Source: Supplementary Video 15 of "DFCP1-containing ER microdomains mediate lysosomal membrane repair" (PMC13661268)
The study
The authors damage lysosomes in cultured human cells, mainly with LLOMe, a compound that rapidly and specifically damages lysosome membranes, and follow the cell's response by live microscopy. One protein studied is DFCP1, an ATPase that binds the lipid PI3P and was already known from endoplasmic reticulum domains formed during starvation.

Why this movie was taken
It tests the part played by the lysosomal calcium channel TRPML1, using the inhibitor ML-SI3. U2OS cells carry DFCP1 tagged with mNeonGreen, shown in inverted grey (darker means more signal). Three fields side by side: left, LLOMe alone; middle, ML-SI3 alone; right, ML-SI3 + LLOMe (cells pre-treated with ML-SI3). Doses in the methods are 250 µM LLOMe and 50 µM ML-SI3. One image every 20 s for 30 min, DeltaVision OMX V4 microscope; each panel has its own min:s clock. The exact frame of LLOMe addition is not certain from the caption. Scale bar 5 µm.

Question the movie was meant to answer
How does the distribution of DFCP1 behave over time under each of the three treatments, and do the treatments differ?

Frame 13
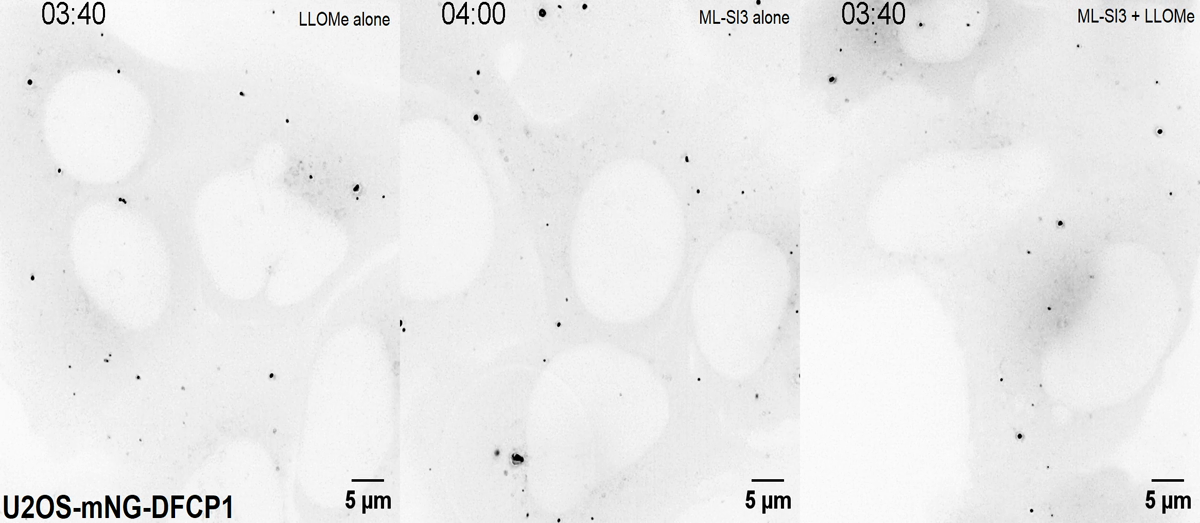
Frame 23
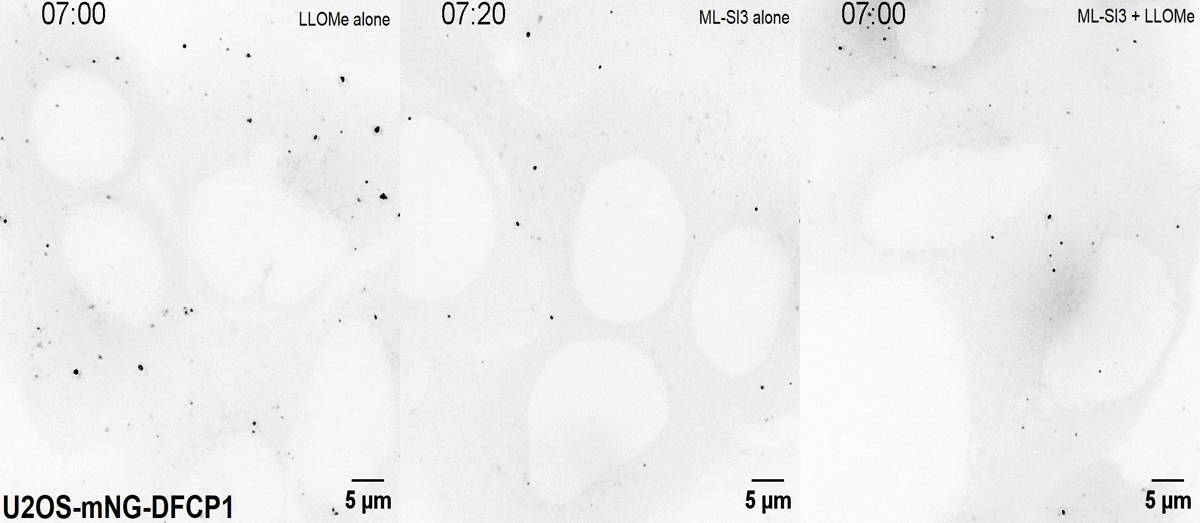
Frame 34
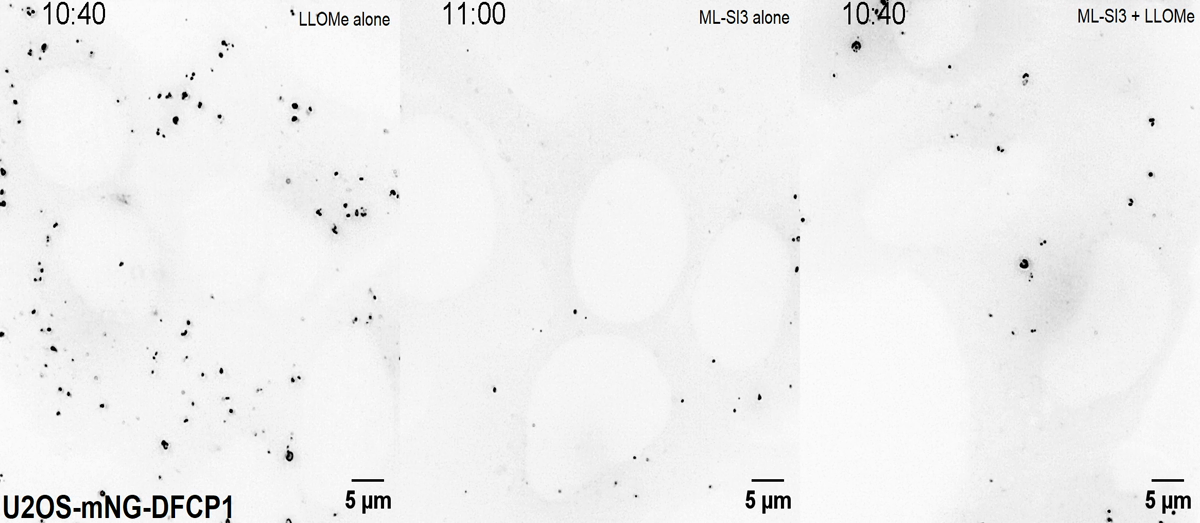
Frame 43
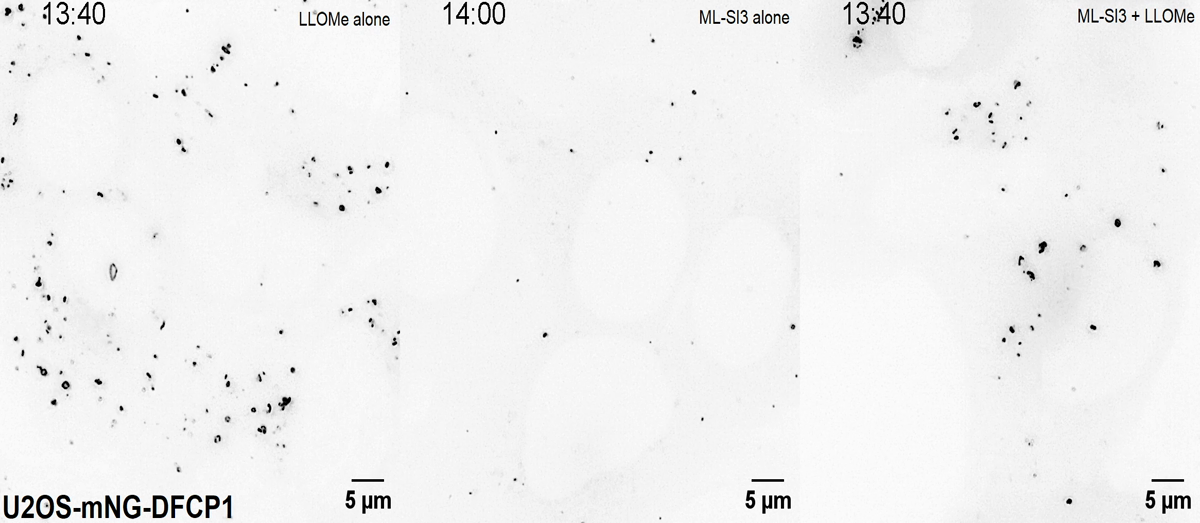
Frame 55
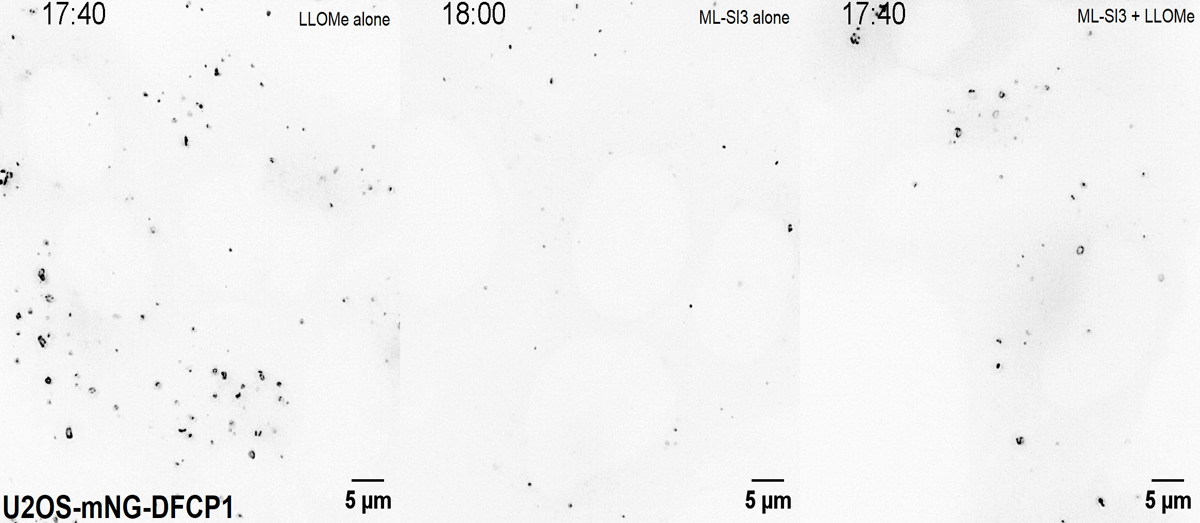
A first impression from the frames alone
TRPML1 block delays the start of the DFCP1 response, but the peak and decline come at about the same time: a shorter window. Seen: with LLOMe alone, puncta rise from about 05:20 and plateau near 11:40-15:00. Pre-treated cells respond only from about 09:00, on about a third as many structures, yet also peak near 13:20 and fade over the same minutes. A simple delay should shift the whole curve later. Inference: TRPML1 may set how early and how many sites start, while termination runs on a clock counted from damage (repair, PI3P turnover, or LLOMe/cathepsin C exhaustion). A residual TRPML1-independent route would then act only late in the window. ML-SI3 could instead have reduced the damage itself, and there is only one field per treatment.

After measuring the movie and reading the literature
Calcium-channel block: fewer damage sites, slightly later start
In the single field shown (1 of 1), cells with the lysosomal calcium channel TRPML1 blocked gather the repair protein DFCP1 at roughly a third of the control level and start about 1-3 minutes later, but the timing of the fade cannot be separated from bleaching and field-to-field variation, so a fixed shut-off clock is not shown.

Missing tests come first. Only one field of ML-SI3 plus LLOMe exists, with no damage marker, calcium readout or channel knockout. Nothing here can assign timing to TRPML1, and what follows describes that field.

DFCP1 gathers on ER patches beside lysosomes damaged by LLOMe. The first reader saw a later start in ML-SI3-treated cells, with the same peak and fade, and inferred a shut-off clock counted from damage.

The weaker response is clear. Spot signal is 0.38-0.39 and excess count 0.26 of LLOMe alone. Per cytoplasm area the treated field is below 4 of 4 LLOMe fields, and ML-SI3 alone does not rise.

The later start is also seen. Scaled to its own peak, signal lags by 1.6-2.0 min and count by 2.7-3.3 min; the treated field is the latest of five in both raw measures. About 1.0-1.6 min of the delay at fixed brightness follows from the smaller response. None of 495 thinned subsets of the LLOMe field reaches 10% so late. Against a treatment effect, tile half-rises and the birth times of long-lived spots do not differ, and after bleaching correction the signal lag over the latest control shrinks to 0.4-0.6 min.

The fixed end is not supported. Raw peaks do coincide, and the raw window is narrower than in 4 of 4 LLOMe fields, with somewhat shorter tracks; these favour the reader. But raw half-fall in LLOMe-only fields runs from 14.7 min in the partner to 20.7-22.7 min in three others, so the shared end holds for 1 of 4. By 10 min after LLOMe only 0.23-0.40 of background contrast is left in this movie. Correcting from the ML-SI3 panel gives half-falls of 18.3 and 18.0 min. Correcting each panel from itself gives 18.0 min and no half-fall at all in treated cells, but also a false rise in ML-SI3 alone. The decline cannot be read from this movie.

The ordinary reading is that TRPML1 supplies part of the calcium that activates ULK1 and PIK3C3, so blocking it leaves fewer sites and perhaps a slower start. That is inference, in line with the source paper and with earlier work in which TRPML1 activation induces DFCP1 puncta. Reduced damage under ML-SI3 is equally untested.

Fig. 4e is described as quantifying these treatments over more than 14 videos each, but its image could not be opened. Those averages, with a damage marker, would settle the question. What remains new is small and may already be plotted.

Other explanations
1. Real TRPML1-dependent lag with an unshifted end (the reader's idea), about 10%. For: lag, raw FWHM, track life. Against: 1 field; the raw shared end holds for 1 of 4 LLOMe fields; after own-panel bleaching correction the treated field does not half-fall in the movie; long-track birth times do not differ.

2. Field, cell, mixing or addition-time differences between separately acquired panels, about 20%. For: tile half-rises in LLOMe-only fields span 3.7-9.7 min, leaving out one near-signalless tile; corrected lag over the latest control is only 0.4-0.6 min by signal. Against: latest of 5 fields in raw data.

3. ML-SI3 reduced the damage or LLOMe activation, about 10%. Untestable here: no LysoTracker or galectin in this movie. The paper reports that E64D, which blocks cathepsin C-dependent LLOMe activation, abolishes DFCP1 accumulation, so less damage would also give a weaker response.

4. Pure bleaching or display artefact: rejected for amplitude, since the treated panel bleached no more than LLOMe alone by 10 min (0.40 against 0.30). Not rejected for the decline.

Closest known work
Nearest: PMC13661268 (source, opened): same experiment and conclusion that TRPML1 contributes. Left as new: only an onset lag and a possible unshifted end, and Fig. 4e may already plot these.

PMC6904751 (opened at passages): TRPML1 agonist induces DFCP1 puncta, reduced by TRPML1 knockdown; the abstract links TRPML1 to ULK1 and VPS34 through CaMKKbeta and AMPK. ML-SI3 reduces WIPI2 puncta in starvation. Same channel-to-PI3P link; no LLOMe onset or decay curves in the passages read.

PMC13442042 (opened at passages): BAPTA-AM blocks TFG and CHMP4B after LLOMe; a TRPML1 agonist alone is sufficient. Different proteins; no ML-SI3 passage returned.

PMC7224388 (opened at passages): lysosomes recover over hours after LLOMe; no basis for a 10-15 min clock.

PMC12871838 (abstract only): cathepsin-dependent LLOMe amyloid; relevant only to the damage rival.

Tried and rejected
- First counting script returned no output; replaced.
- Pure time shift of the raw LLOMe curve: rise shift +1.2 (signal) or +2.2 min (count), fall shift -1.2 or -1.1 min, which favours the reader. After correction from the ML-SI3 panel, fall shift is -0.4 (signal) or +5.9 min (count), so it is unstable.
- Per-panel bleaching correction: keeps a small signal lag but invents a rise in ML-SI3 alone, so its falls are not trusted.
- Amplitude or threshold artefact as the whole cause of the lag: rejected.
- SAR405 and thapsigargin panels: different perturbations, not used.
- Searches turned up no ML-SI3/LLOMe timing result by title and abstract.

